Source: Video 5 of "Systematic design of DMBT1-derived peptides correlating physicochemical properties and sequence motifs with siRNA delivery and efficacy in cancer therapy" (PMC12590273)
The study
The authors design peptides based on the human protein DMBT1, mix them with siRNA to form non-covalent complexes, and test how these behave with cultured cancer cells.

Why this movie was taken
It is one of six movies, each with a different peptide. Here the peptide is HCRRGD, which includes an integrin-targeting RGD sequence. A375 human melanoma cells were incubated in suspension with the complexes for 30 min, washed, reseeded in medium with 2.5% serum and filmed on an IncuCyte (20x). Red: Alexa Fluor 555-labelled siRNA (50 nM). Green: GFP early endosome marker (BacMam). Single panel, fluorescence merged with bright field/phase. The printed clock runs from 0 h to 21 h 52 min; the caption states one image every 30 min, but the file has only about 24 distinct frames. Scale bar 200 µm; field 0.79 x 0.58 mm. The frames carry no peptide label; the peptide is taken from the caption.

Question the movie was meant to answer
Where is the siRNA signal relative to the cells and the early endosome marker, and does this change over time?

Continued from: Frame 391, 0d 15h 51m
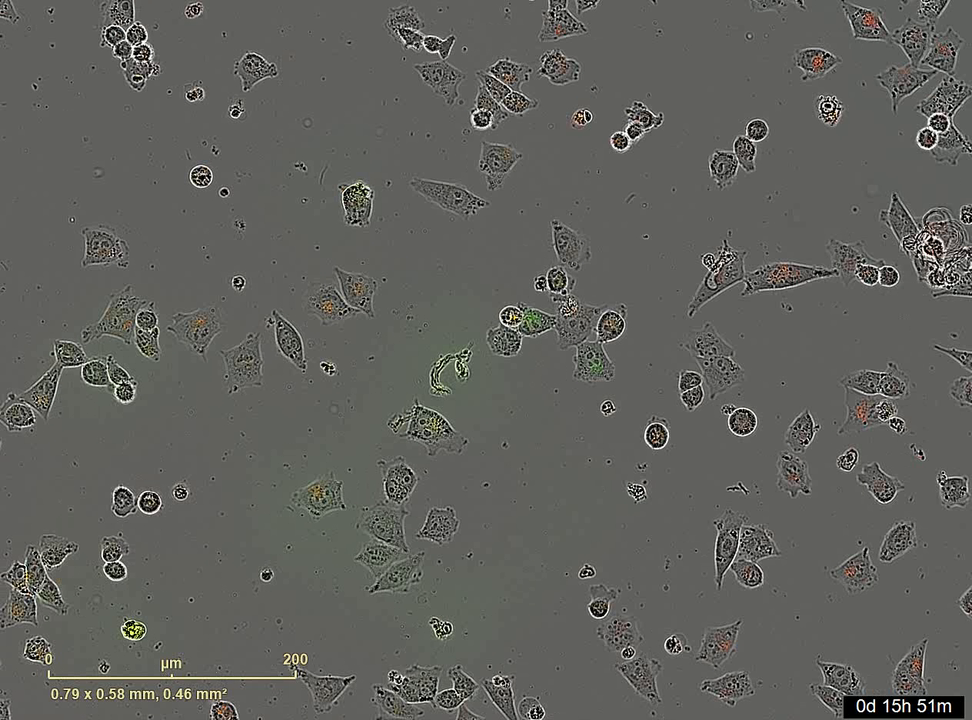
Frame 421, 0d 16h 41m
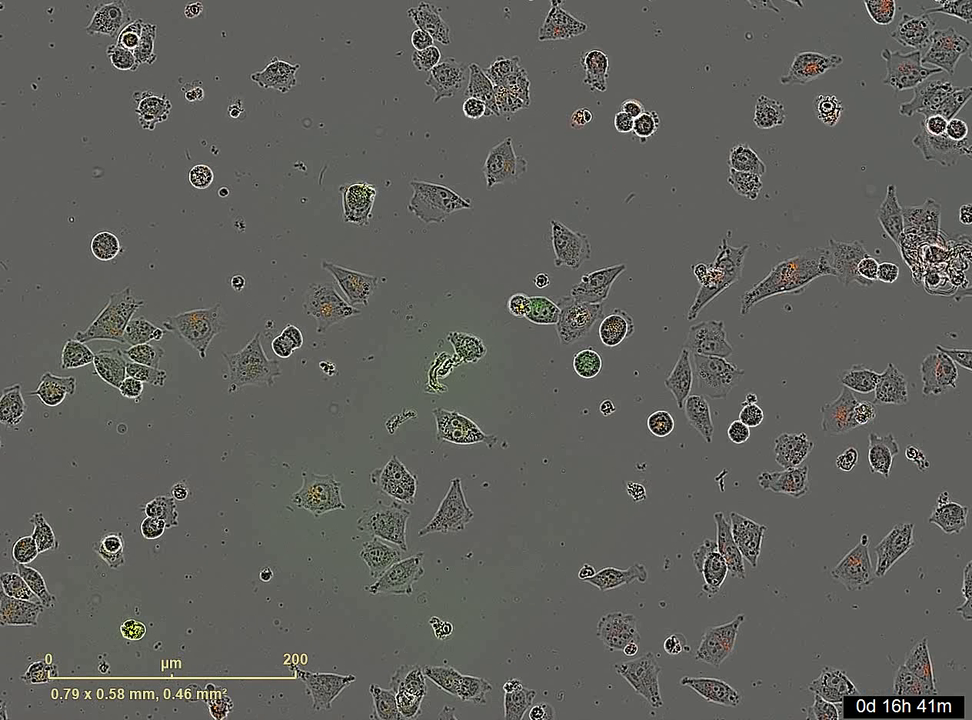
Melanoma cells keep cycling, and the early endosome marker now follows a cell into rounding. The marker cell below its cluster, spread with a perinuclear patch at 15 h 51 min, has become a sphere with marker distributed through it. Mitosis is likely, although this lineage divided only about 10 hours ago, so detachment or death remains possible. Its siRNA-rich neighbour is still round and unpaired after roughly two hours, favouring arrest or death. The other marker cell still touches the compact remains of the siRNA-rich cell that blebbed at 10 h 51 min. That body now carries nearly as much signal in the marker channel as siRNA, which fits growing autofluorescence in a dead cell and is poor evidence for colocalization.

Right of centre, the spindle-shaped loaded cell has broadened toward its neighbour, and its puncta have regathered into a tighter cluster, again consistent with vesicular retention. Nearby, a round pair with little siRNA has flattened into two cells, and a single sphere has become a touching pair. At left, a tapered cell is now two-lobed and another has rounded, so division continues among lightly loaded cells too.

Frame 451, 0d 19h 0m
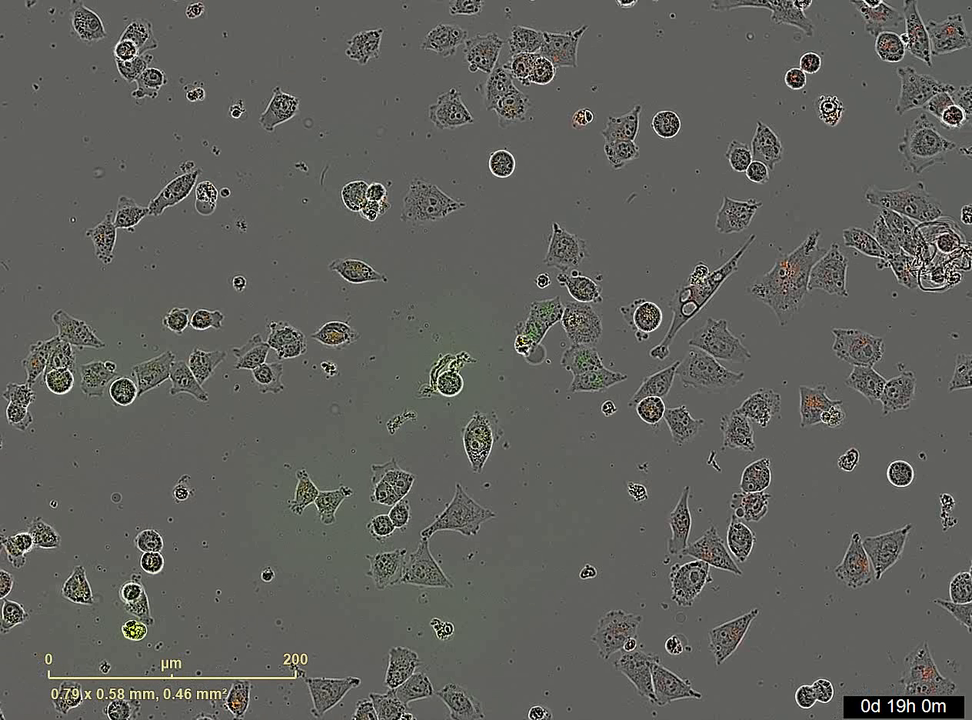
The early endosome marker lineage has divided again, and reforming interphase cells are regathering their endosomes. The marker sphere of 16 h 41 min has become two flattened daughters with marker patches near their nuclei, which confirms mitosis over detachment or death. Its sister has probably divided too, as two touching marker cells now occupy its place. The dead siRNA-rich cell stuck to them has shrunk further and carries mixed signal, while the unmarked cell that had brushed past has moved off and rounded. None of the four marker cells shows clear siRNA clusters, leaving colocalization untested.

The siRNA-rich round neighbour remains unpaired, with beaded remnants at its edge, so arrest, death or a slow mitosis are all possible. Right of centre, the broad loaded cell has spread, and its puncta are scattered more widely, probably following its shape. Its elongated sister, which inherited less siRNA, now holds large clear vacuoles. It also still carries the clump of dead-cell debris from its mother, and one clear compartment was already visible beside that clump at 15 h 51 min. The vacuoles may therefore hold engulfed debris, or be swollen macropinosomes or late endosomes; a link to the complexes is unproven.

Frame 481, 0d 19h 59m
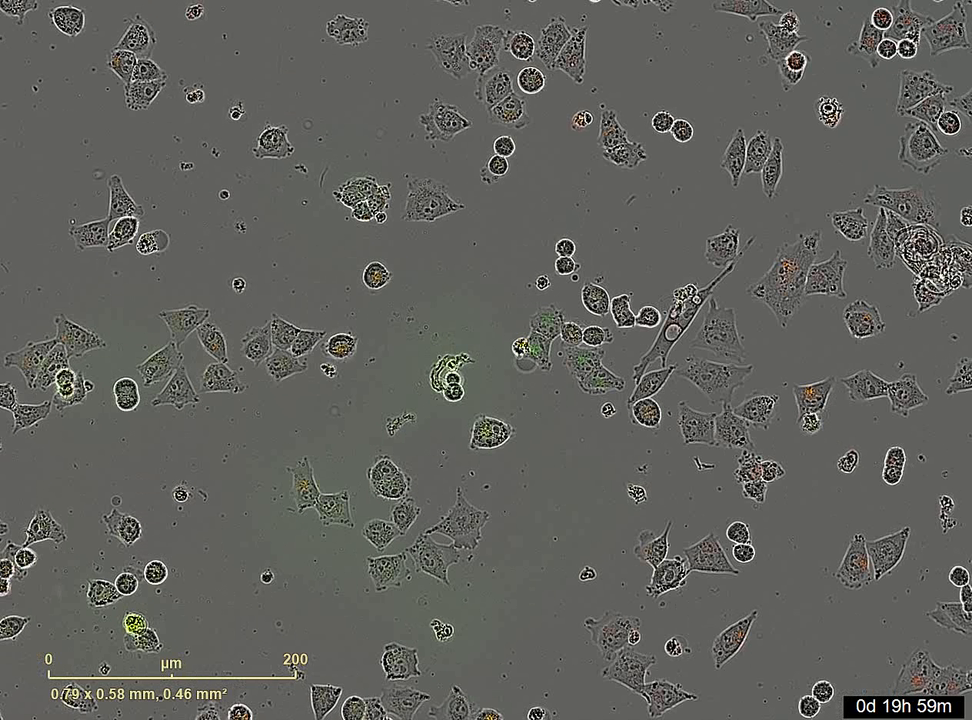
Another wave of melanoma cells is passing through mitosis, so siRNA cargo is still being divided late in the movie. Single spheres have become touching pairs near the upper centre, at the right and at left, while a cell that was spread an hour ago above the early endosome marker group is now a round pair. A pair right of the upper centre has already flattened alongside its neighbour. The siRNA-bearing tapered cell left of centre has rounded, probably for mitosis.

The siRNA-rich round neighbour appears to have become two uneven, joined bodies. This could be a delayed division or fragmentation, so death is less certain than I suggested.

The broad loaded cell and its smaller loaded neighbour keep discrete puncta near their nuclei, consistent with vesicular retention. The vacuolated cell survives with one large vacuole and smaller ones, so a vacuole may have shrunk or fused. The marker cells still lack clear siRNA clusters, leaving colocalization untested.

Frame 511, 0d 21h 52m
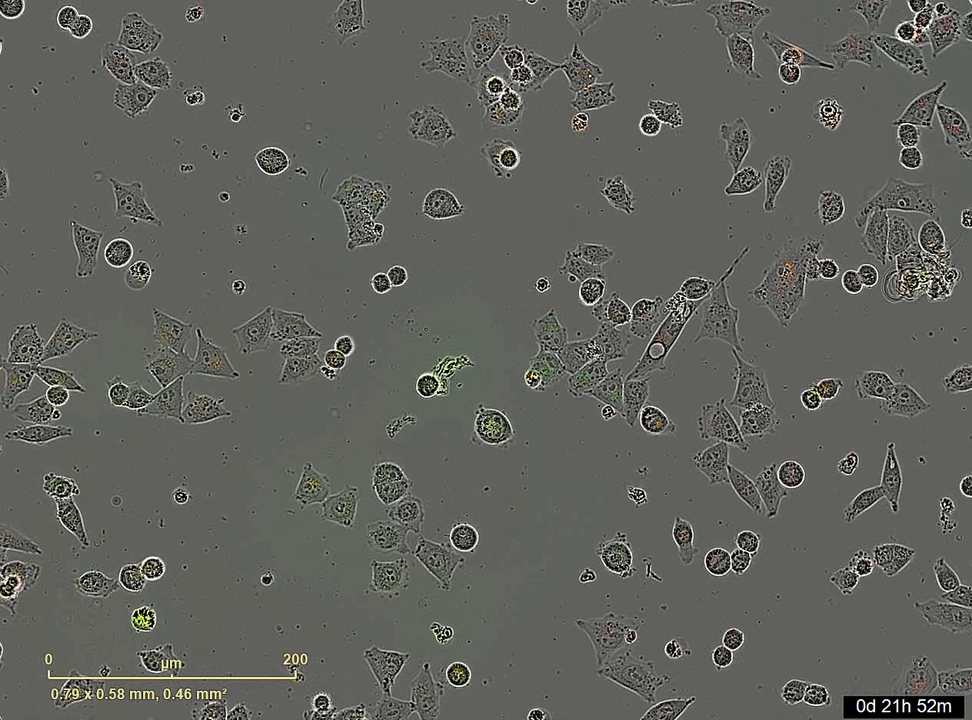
The melanoma cells are completing the mitoses under way at 20 h, so siRNA cargo is still being split among more cells. Both rounded siRNA-bearing sisters left of centre have become touching pairs, confirming a second division of that lineage about 12 to 15 hours after the first, while pairs above the early endosome marker group and at the right have flattened. The tapered loaded cell at the right has contracted, but the round body against it is probably the dead body it has carried for hours, so this is not clear division. The uneven bodies beside the marker cells are now two partly flattened cells with specks in both, which favours delayed division over the arrest or death I suggested.

The broad loaded cell remains spread with puncta around its nucleus. After almost 22 hours, visible siRNA is still mainly punctate, consistent with late endosomes or lysosomes; cytosolic escape below detection remains possible. Few bright clusters are left, as expected when cargo is shared among many daughters. The vacuolated cell survives, still with a large vacuole.

Marker cells keep patches near their nuclei without clear siRNA clusters. Elsewhere, siRNA clusters now carry more signal in the marker channel than earlier, but this has risen across the field and is strongest on the side with more diffuse background, so autofluorescence or background is likelier than arrival in early endosomes. The mixed-signal body against one marker cell is the siRNA-rich cell that collapsed at 10 h 51 min. The movie shows perinuclear retention and dilution but leaves colocalization unresolved.

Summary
A375 melanoma cells begin the movie already loaded with siRNA, carried as puncta that probably lie in endocytic vesicles; uptake itself came before filming. At 0 h most cells are attached, and load varies widely. By 2 h, puncta in several cells have tightened beside the nucleus, as expected if dynein gathers late endosomes and lysosomes there, although shape change contributes. Some early marginal signal, including specks on a migrating cell's trail at 0 h 36 min, was probably outside cells.

The cells crawl and divide throughout. When loaded cells round up (6 h 28 min, 8 h 1 min), their puncta spread through the cell and pass to daughters; after respreading they often regather (9 h 51 min, 14 h 25 min). In three tracked divisions the two daughters together kept about 80 to 100% of the mother's signal, so division mainly shares the cargo. From 3 h 20 min to 21 h 52 min the area of bright siRNA signal fell by about four fifths but the total by only about a fifth, although autofluorescence adds to the late total. A few cells probably die, including a blebbing loaded one at 10 h 51 min, but most keep growing. At 21 h 52 min the remaining visible siRNA is still mainly punctate.

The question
The movie answers this partly. The siRNA signal is largely cell-associated, changing from marginal specks and mixed clusters (0 h) to mostly perinuclear puncta (from 2 h 2 min), temporarily dispersed at mitosis (6 h 28 min) and shared among more cells by 21 h 52 min. Surface-bound and internalized signal cannot always be separated, and undetected cytosolic escape is possible.

Its position relative to early endosomes is not resolved. Clear marker is essentially confined to one lineage with little siRNA (0 h, 10 h 51 min, 19 h 0 min, 21 h 52 min). Many siRNA clusters do carry weaker signal in the marker channel, and it grows: in the lineage left of centre it rises from about 0.3 to 0.75 of the siRNA signal. But it rises across the whole field, is strongest where the diffuse background is higher, and behaves the same way in the study's HE25 movie, so background or autofluorescence is likelier than entry into early endosomes. The round body with mixed signal beside the marker cells is the loaded cell that collapsed at 10 h 51 min. In the companion movies, HE25 labels most cells far more heavily at 0 h (about twentyfold more siRNA-positive area), while TDHR shows almost no siRNA signal; HCRRGD lies between, but what its RGD sequence contributes cannot be judged without an RGD-free version.

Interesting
Sister cells may inherit unequal siRNA shares. Sisters differed at 4 h 9 min and by about three to one at 14 h 25 min, but were nearly equal at 9 h 51 min both left of centre and at the upper right. Vesicles may segregate by chance or with a spindle pole, making silencing uneven. Confidence is moderate; three-dimensional imaging of sisters with a knockdown reporter would test it.

Loaded cells keep cycling at a normal pace. The early endosome marker lineage divided by 6 h 28 min and again by 19 h 0 min, roughly 10 to 14 hours apart, and the siRNA-loaded lineage left of centre divided by 8 h 1 min and again by 21 h 52 min, about 12 to 15 hours apart. Untreated A375 cells in another study took 13 to 15 hours on average between divisions [PMC8167853], so these intervals need no fast clone and give no sign that the complexes slow the cycle. Confidence is moderate, as images are 0.5 to 2.3 hours apart; tracking untreated cells alongside would test it.

The sister that inherited less siRNA at 14 h 25 min held large clear vacuoles by 19 h 0 min and survived to 21 h 52 min. It also carried a clump of dead-cell debris from its mother, with a clear compartment beside it from 15 h 51 min. The vacuoles may hold engulfed debris, or be swollen macropinosomes or late endosomes. A link to peptide is uncertain, since it is one cell; dextran, LAMP1 labelling and peptide-only controls would help.

